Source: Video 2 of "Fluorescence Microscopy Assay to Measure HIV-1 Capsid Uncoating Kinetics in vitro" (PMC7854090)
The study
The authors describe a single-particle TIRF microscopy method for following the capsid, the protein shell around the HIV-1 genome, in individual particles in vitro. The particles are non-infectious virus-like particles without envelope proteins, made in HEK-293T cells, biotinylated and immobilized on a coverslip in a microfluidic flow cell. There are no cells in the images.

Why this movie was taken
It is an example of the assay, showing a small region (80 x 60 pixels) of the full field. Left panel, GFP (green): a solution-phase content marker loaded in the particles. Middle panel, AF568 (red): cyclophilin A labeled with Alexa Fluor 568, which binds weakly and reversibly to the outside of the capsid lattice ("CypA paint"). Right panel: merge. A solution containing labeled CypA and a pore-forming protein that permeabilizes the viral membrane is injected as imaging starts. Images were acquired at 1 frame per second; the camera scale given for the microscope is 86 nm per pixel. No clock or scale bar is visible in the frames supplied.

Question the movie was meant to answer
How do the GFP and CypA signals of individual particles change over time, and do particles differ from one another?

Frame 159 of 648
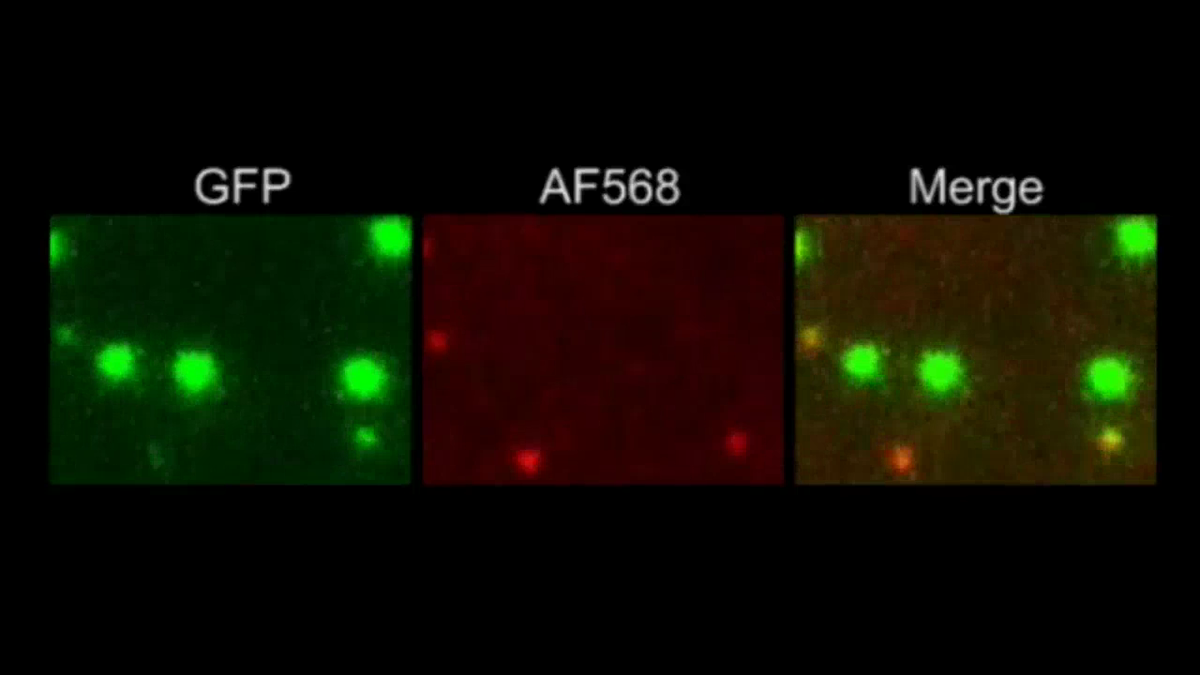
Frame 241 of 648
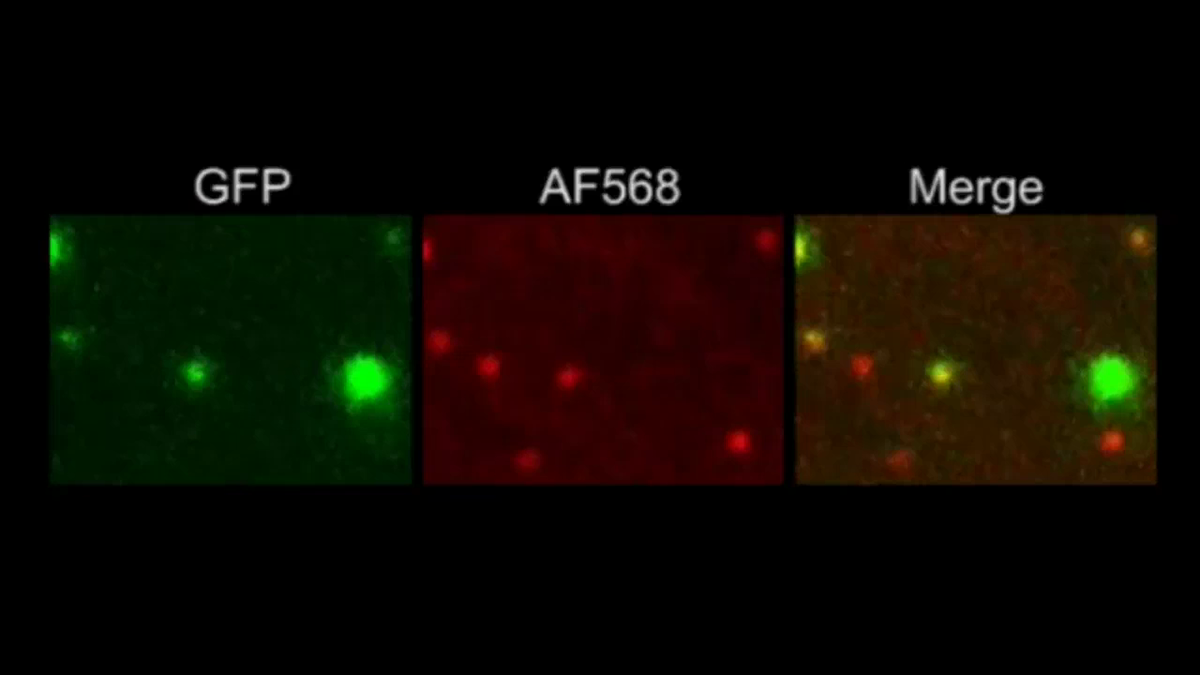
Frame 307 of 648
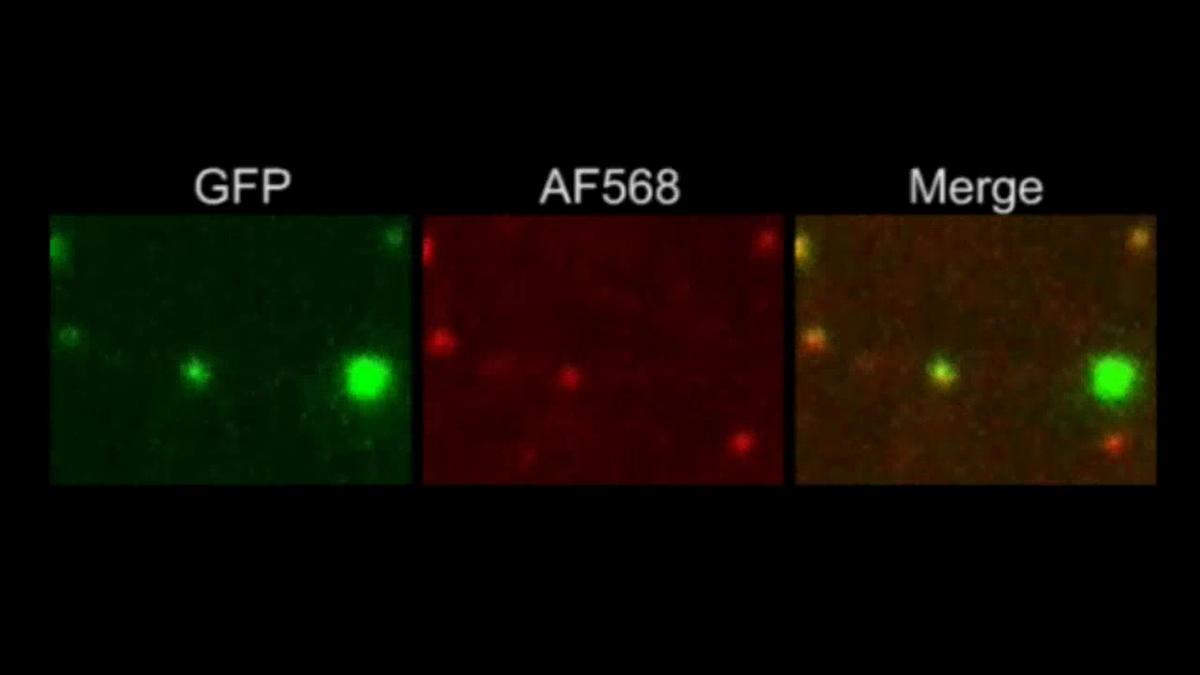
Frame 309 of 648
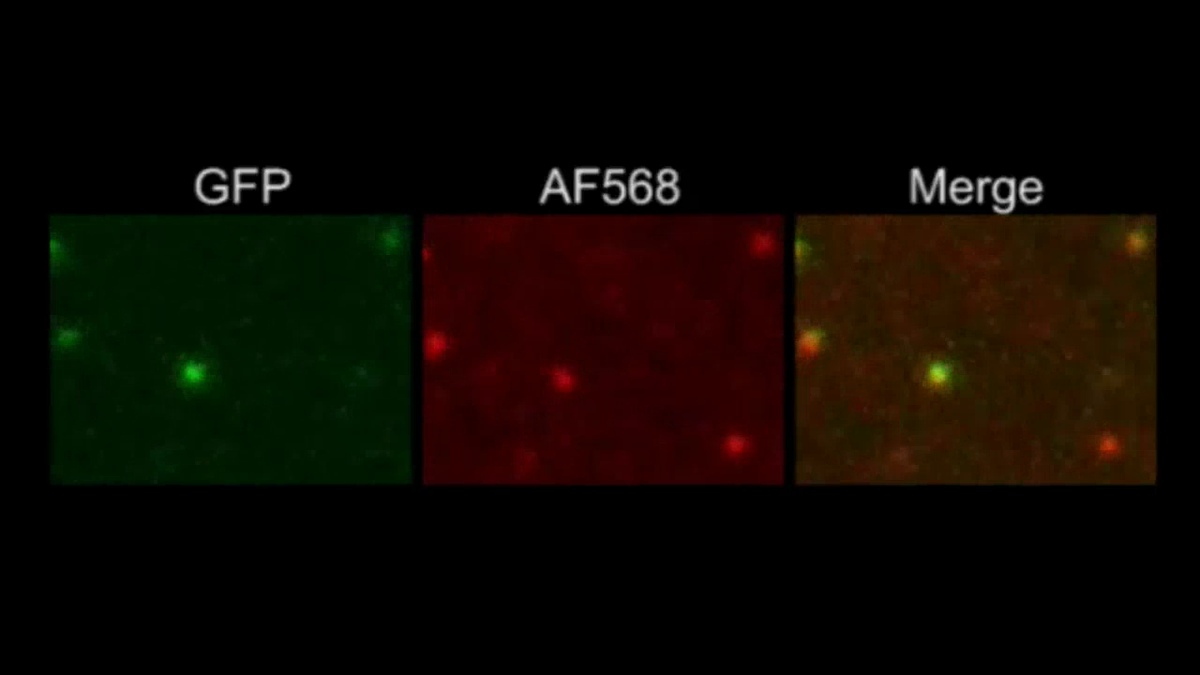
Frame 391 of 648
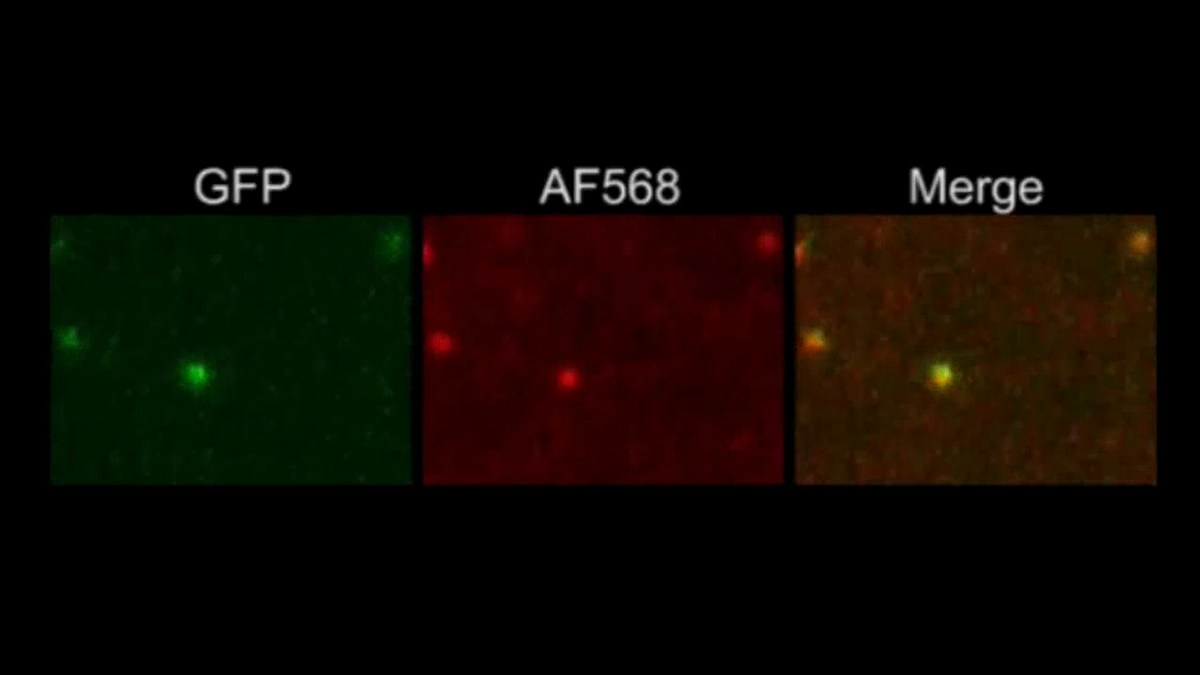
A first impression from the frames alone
An opened, GFP-empty capsid keeps most of its CypA-binding lattice for nearly three minutes, then fails quickly. Seen: the trapped GFP is clear at frame 167 and gone by 185. CypA stays bound through about 350 (apart from a loss of about a fifth near 300-310), is weaker at 370 and is a trace by 391. In the other three capsids that lost trapped GFP, CypA loss began about 40-70 s after the main GFP drop. Established: in this assay without stabilizing ligands, capsid opening is usually followed by rapid lattice collapse. Inference: an open shell can be metastable, perhaps because the first defect sits where few CA contacts are weakened, because IP6 or another packaged ligand stays bound, or because a second nucleation event is needed. The flat-then-fast course suggests a delayed trigger rather than steady subunit loss.

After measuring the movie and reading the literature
An emptied HIV shell lingers before falling apart
One HIV capsid that had already leaked its contents kept most of its protein shell for about two and a half to three and a half minutes before falling apart, slower than most but not exceptional, since 9 of 54 particles in the full field took longer to lose half their shell signal.

The question was whether one HIV-1 capsid stayed largely assembled after it had opened. It did, in one particle of one experiment; no independent replicate could be examined. After its membrane was permeabilised at frames 157-159, the lower-right particle held trapped GFP for about 15 frames, then lost over 90% of it between frames 173 and 185. Cyclophilin A binding did not change: 87 units before opening, 90-91 up to frame 305, against blank-spot noise of about 3. Binding then slipped to 74, 65, 31 and finally 13. Plateau-and-ramp fits far better than steady decay, but a slow loss of about a quarter precedes the fast phase, and the same particle looks more gradual in Video 1. 'Flat, then fast' is therefore too simple.

The three other opening particles in this region began losing CypA about 50-70 frames after GFP loss, against about 134 here. Comparing the file with Figure 5 implies about 1.23 s per frame (inferred), so the delay is about 165 s to first loss and 215 s to the fast phase.

Is that unusual? Video 1 is the full field from which this region was cut. Of 54 openings there with a fitted CypA loss, 8 started to lose CypA later than this particle and 9 took longer to reach half. Time to half-loss fits one exponential (mean 143 s, p=0.69), under which about 20% would be slower. One result went against the simple picture: time to first loss rejects one exponential (p=0.0008). The departure comes from an excess of almost immediate losses, not from a separable slow class. The three longest lags exceed 360 s, but two keep weak GFP and may not have been fully open.

The particle's own faint green residue (7.2 units) sits about 3 above a crosstalk estimate whose scatter is 2.5, so a little retained GFP, or a later true opening, cannot be excluded.

The source paper shows this region in Figure 5 and a lagging example in Figure 6B, without discussing delay. Gifford and Melikyan found most cores lose no detectable CA on opening and measured a variable lag with half-time 102 s to terminal loss. Márquez and colleagues reported a short dwell and a 70-100 s half-life in this assay.

Seen: the order of events, the durations and the rank. Untested: why this capsid waited. Defect position, packaged IP6 or second nucleation cannot be distinguished here. The observation is sound; special metastability is not needed, and the intermediate is already known.

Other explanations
1. Bleaching or compression mimics GFP loss: under 3%. Trapped GFP in the central and upper-left particles lasts hundreds of frames in the same light; LR loses over 90% in about 12 frames.
2. The frame 173-185 loss is slow emptying of the envelope, and the true opening is near frame 350 when the last 5-7 units vanish: about 12%. For: LR sits about 3 units above the crosstalk line. Against: that is near the scatter between particles, and in Video 1 LR keeps only 1.0 unit of an initial 26.9.
3. A second CA assembly in the virion carries the CypA: about 5%. LR's level (about 90) is not double that of the central (67-94) or upper-left (74-84) particles. Not directly testable here.
4. A distinct long-lived open class: about 7%. Against: half-loss times fit one exponential. For: onset CV exceeds 1; the three longest lags exceed 360 s, but two of them keep 3.7-4.1 units of GFP during the lag and may not be fully open.
5. Playback timing: scales all lags equally and does not alter rank.

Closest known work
Nearest: PMC10832047 (Gifford & Melikyan 2024, opened). Directly labelled CA plus iYFP: about 82% of 49 cores in vitro show no CA loss when iYFP is released; lag to terminal loss T50 102 s, single-exponential fit. Same: opened, CA-rich intermediate with variable lag. Differs: direct CA label, saponin, terminal loss rather than half-loss, average CA decay gradual (T50 24 s). My 102 s half-loss median measures a different endpoint, so the equal number is not a match.
PMC6039174 (Márquez 2018, opened): same assay; decay starts 'within a short dwell time', median half-life about 70-100 s, heatmaps of all openings (figures not viewable); PF74 keeps open lattices.
PMC10863983 (2024, opened): same assay; half-life under 1 min without drug, IP6 slows but does not prevent collapse, lenacapavir holds open lattices for hours.
PMC6039178 and PMC4913920: opened at search terms only; nothing closer found.
Left as new: only this one particle's numbers.

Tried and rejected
My first tail figures (16% over 158 s, 12% over 216 s, 'agreeing with one exponential') counted two particles as censored though one visibly collapsed; direct counts are 7 of 54 and 5 of 54, and onset lags do not fit one exponential. Among 30 openings with cleaner GFP loss, 3 are slower than LR; LR itself fails that filter.
The looser set of 216 openings mixes slow permeabilisation and is not used for rank.
Sharp one-fifth CypA step at 300-310 tied to the neighbour's rupture at 307-309: not supported as a clean step.
Residual GFP as proof of a closed compartment, or as pure crosstalk: neither established.
One file frame as one second: rejected against Figure 5.
A check crashed on an index error and was rerun as a check.

